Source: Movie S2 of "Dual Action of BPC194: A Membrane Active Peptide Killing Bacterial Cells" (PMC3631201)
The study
The authors examine how a synthetic cyclic peptide, BPC194, c(KKLKKFKKLQ), acts on membranes. They use E. coli cells, lipid vesicles and molecular dynamics simulations, and compare it with a linear peptide of the same sequence, BPC193.

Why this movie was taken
It is the BPC194 condition in a set of three live-imaging movies; the other two show cells without peptide and cells with BPC193. E. coli K-12 strain MC1061, grown in LB at 37°C, was mixed with peptide (12.5 µM BPC194 here), placed on LB-agarose on a multiwell slide and covered with a coverslip. Imaging is by differential interference contrast (DIC) transmitted light with a 63× objective. There is no fluorescent marker; grey relief shows optical contrast only. Single panel. Printed clock runs from 60 min to 175 min in the usable frames; the interval between frames is not stated, and several of the 13 frames are repeats. Scale bar 10 µm.

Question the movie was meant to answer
How do the number, arrangement and appearance of E. coli cells behave over time in the presence of BPC194?

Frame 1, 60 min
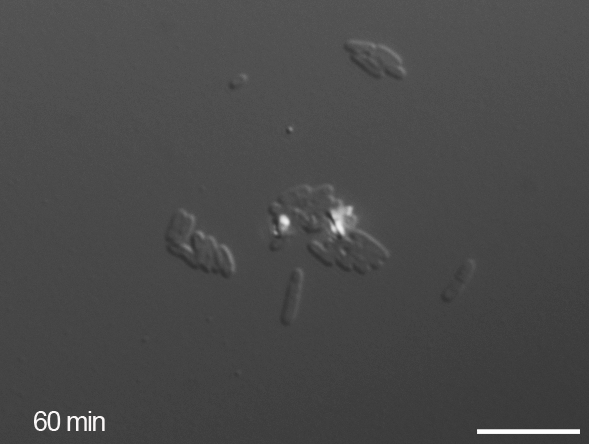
Each rod is an E. coli cell enclosed by an outer membrane coated in anionic lipopolysaccharide, a thin peptidoglycan wall, and an inner membrane rich in phosphatidylethanolamine, phosphatidylglycerol and cardiolipin. The inner membrane holds the proton gradient that powers ATP synthesis and transport, while turgor and wall synthesis let the rod lengthen and divide at mid-cell. This takes 20-30 minutes in well-aerated warm LB, but the no-peptide movie of this set shows about 35-50 minutes on the slide, with daughters side by side in flat microcolonies. BPC194, with six lysines beside leucine and phenylalanine, should be drawn to these anionic surfaces and insert into them; the movie asks whether cells can still grow and divide under that attack.

At 60 min the population is mixed. Two compact groups of roughly five to eight aligned rods could be microcolonies, but at this time groups in the no-peptide and BPC193 movies hold only about two to four cells. Some of the grouping here may therefore be clumping rather than division. Other cells remain solitary: one is just under 6 µm long with no clear septum, and another has a faint boundary near its middle suggesting division. The largest cluster is disordered apart from a fan of aligned rods along one edge. It holds intensely refractile clumps, possibly aggregated peptide with dead cells or debris, which DIC cannot identify; neither companion movie shows such clumps. Most rods keep intact outlines, but that does not show that their membranes are sealed.

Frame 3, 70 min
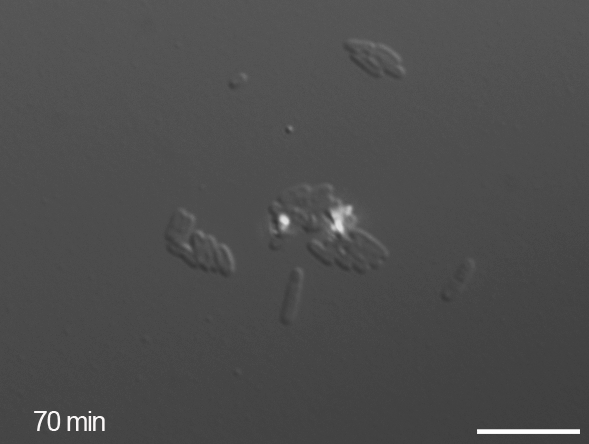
The cells have stopped growing, or nearly so. At the pace of the no-peptide cells, ten minutes should lengthen the solitary rod by about a fifth, roughly 1 µm, yet its length holds within about 0.1 µm, and the aligned groups neither spread nor add cells. The two-part rod has not separated either. Its boundary is less distinct, but relief softens by about 15-20% in all the measured rods and groups, so a slight focus or lighting change probably explains most of it. This is not evidence that septation reversed.

Arrest without visible lysis would fit BPC194 making the inner membrane leaky: the proton gradient collapses, ATP and precursor supply fail, and wall synthesis stops, while the peptidoglycan still holds each rod's shape. Earlier work on model membranes tied BPC194 to stable pores and membrane fusion (PMC6152393). Applying that to these cells is inference, since DIC shows neither permeability nor voltage. Poor slide conditions are a weaker explanation, because cells in the no-peptide and BPC193 movies are already enlarging in this window. If the groups are microcolonies, their divisions came before this interval. The refractile clumps stay in place.

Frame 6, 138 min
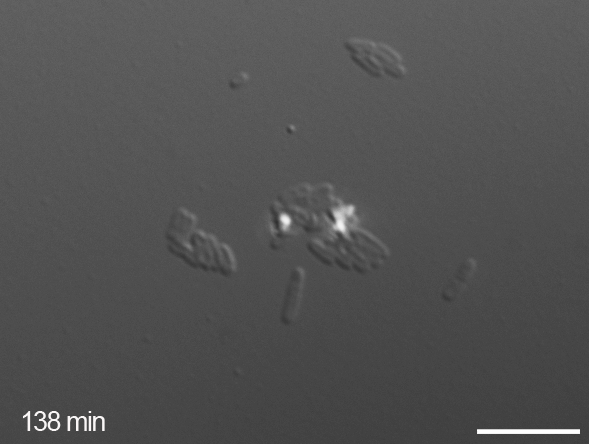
The cells remain arrested: over another 68 minutes, no rod visibly elongates, divides, bursts or leaves its group. In the no-peptide and BPC193 movies, cell groups enlarge about two-and-a-half- to nearly fourfold over a similar window, between one and two generations. Here the solitary rod is still one cell just under 6 µm long, and the aligned groups keep the same members, outlines and area. The two-part rod has not separated, but its internal divisions are clear again, and relief sharpens across the rods and groups, so their softness at 70 min was probably focus or lighting.

The growth in both companion movies weakens cooling or a poor slide as the explanation and points to BPC194 itself, though each condition is represented by one field. It also suggests that the ring matters, because the linear peptide of the same sequence lets cells multiply. A lasting loss of inner-membrane energization by BPC194 fits, with the peptidoglycan sacculus preserving rod shape even if the cells are dead. DIC cannot tell killing from stasis.

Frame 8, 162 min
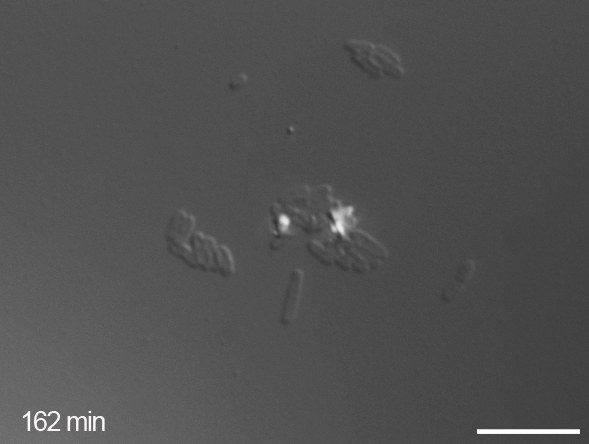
The cells stay arrested, and none recovers: by 162 min, 102 min into the record, the solitary rod is still just under 6 µm long, the two-part rod has not separated, and every group keeps its members and outline. No-peptide cells on their slide enlarge about four-and-a-half-fold in the same time, a little over two generations. Cells inside the groups, which neighbours might have shielded from BPC194 by absorbing it, as happens with other fast-permeabilizing peptides in dense populations (PMC13420454), do not grow out either. Any survivors are therefore not dividing at a visible rate.

The rods also do not burst. When β-lactams block wall synthesis in energized cells, turgor ruptures the weakened envelope (PMC8372035). If BPC194 has made the inner membrane leaky, turgor would probably be low and the sacculus could persist as an intact case, though this is a guess. All the rods and groups look fainter, by about 25-35% relative to 60 min, while the free particle and the small two-lobed body nearby lose only about 15%. The excess could mean that cells are losing cytoplasm, but illumination and perhaps focus also shifted, so it is only a hint of leakage.

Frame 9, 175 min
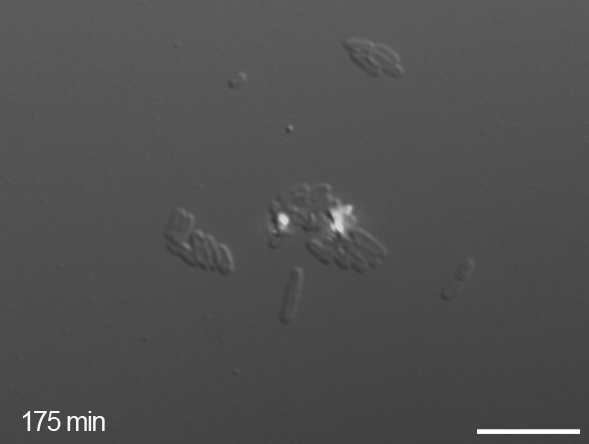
The cells are as arrested at 175 min as they were at 60 min. From 162 to 175 min no rod lengthens, separates or lyses, and no group gains or loses a recognisable member. Over about the same 115 min, no-peptide cells in the companion movie enlarge roughly fivefold, between two and three generations, yet here the solitary rod is still one cell just under 6 µm long and the two-part rod is still joined.

The two-part rod's outline and internal divisions are somewhat clearer again, so part of its faintness at 162 min was focus or lighting. The recovery is incomplete: rods and groups keep about 70-85% of their 60-min relief, whereas the free particle is back to its starting contrast and the small two-lobed body to about 90%. A modest loss of cell mass through a leaky envelope would do this, but residual focus differences could too. Any abrupt shrinkage came before 60 min; LL-37, for comparison, slows or halts E. coli growth within about 10 min and shortens cells as the membranes open (PMC5509375).

The lasting arrest with intact outlines fits early inner-membrane failure inside a surviving peptidoglycan sacculus, but pore formation, slower leakage and non-lethal stasis would all look alike here. Regrowth after peptide removal or a permeability dye would be needed to separate them.

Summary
*E. coli* grows by coupling an energized inner membrane to peptidoglycan synthesis: the proton gradient and ATP support transport and precursor supply, turgor stretches the wall, and the septum divides the rod. BPC194, which is cationic and amphipathic, is expected to bind the anionic envelope and disturb that inner membrane; in earlier work it was tied to pores and fusion in lipid membranes (PMC6152393).

At 60 min the field holds solitary rods, aligned groups and one largely disordered cluster with refractile clumps. By 70 min no rod has visibly lengthened. At 138, 162 and 175 min the solitary rod is still just under 6 µm long, the two-part rod is still joined, and the groups keep their outlines. The same holds at 252 min, where the record ends. In the no-peptide movie, cell groups enlarge about fivefold between 60 and 177 min, and BPC193-treated cells nearly fill the field by 224 min. No BPC194-treated cell visibly bursts. Early membrane de-energization inside a surviving peptidoglycan sacculus would explain arrest without loss of shape, but this is inference: DIC shows neither voltage nor permeability, and the first 60 min are missing.

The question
In BPC194, the cells neither multiply nor rearrange: from 60 to 252 min the recognisable cells stay constant in number, the groups neither spread nor disperse, and rods keep their length and outline. Their appearance changes only slightly. Relief in the rods and groups varies with focus and lighting, but it stays about 15-30% below its 60-min level while a free particle regains its contrast, a weak hint of slow loss of cell contents.

The movie answers the descriptive question clearly, best by comparing 60, 175 and 252 min, although individual cells in the central cluster cannot be counted reliably. Growth in the no-peptide and BPC193 movies makes poor slide conditions unlikely and points to the cyclic peptide, with one field per condition. The movie still cannot separate death from stasis or show how BPC194 acts on the membranes.

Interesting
1. The central cluster's refractile clumps persist beside cells throughout and are absent from the no-peptide and BPC193 fields. They could be peptide complexed with lipopolysaccharide, nucleic acid or debris from dead cells, or unrelated material. Confidence in a peptide origin is low from one field; labelled BPC194 with membrane and DNA stains, plus a peptide-only slide, would test it.

2. Some rods lie in ordered, side-by-side groups that never expand. They may have divided before the peptide took effect, or BPC194 may have neutralized surface charge and agglutinated them, as some cationic peptides do (PMC5736615). The groups are larger than most in either companion movie at 60 min, which favours some clumping, while the side-by-side order favours division; confidence in either is low. Imaging from peptide addition, with two differently labelled strains mixed, would distinguish clones from aggregates.

3. The two-part rod never separates. Its divisome could have stalled when energy or precursors failed, or its boundary could reflect condensed nucleoid or cytoplasm. The persistence is clear, but the cause is uncertain. FtsZ-GFP, a fluorescent D-amino acid for new wall, a DNA dye and a voltage dye would show which process stopped first.

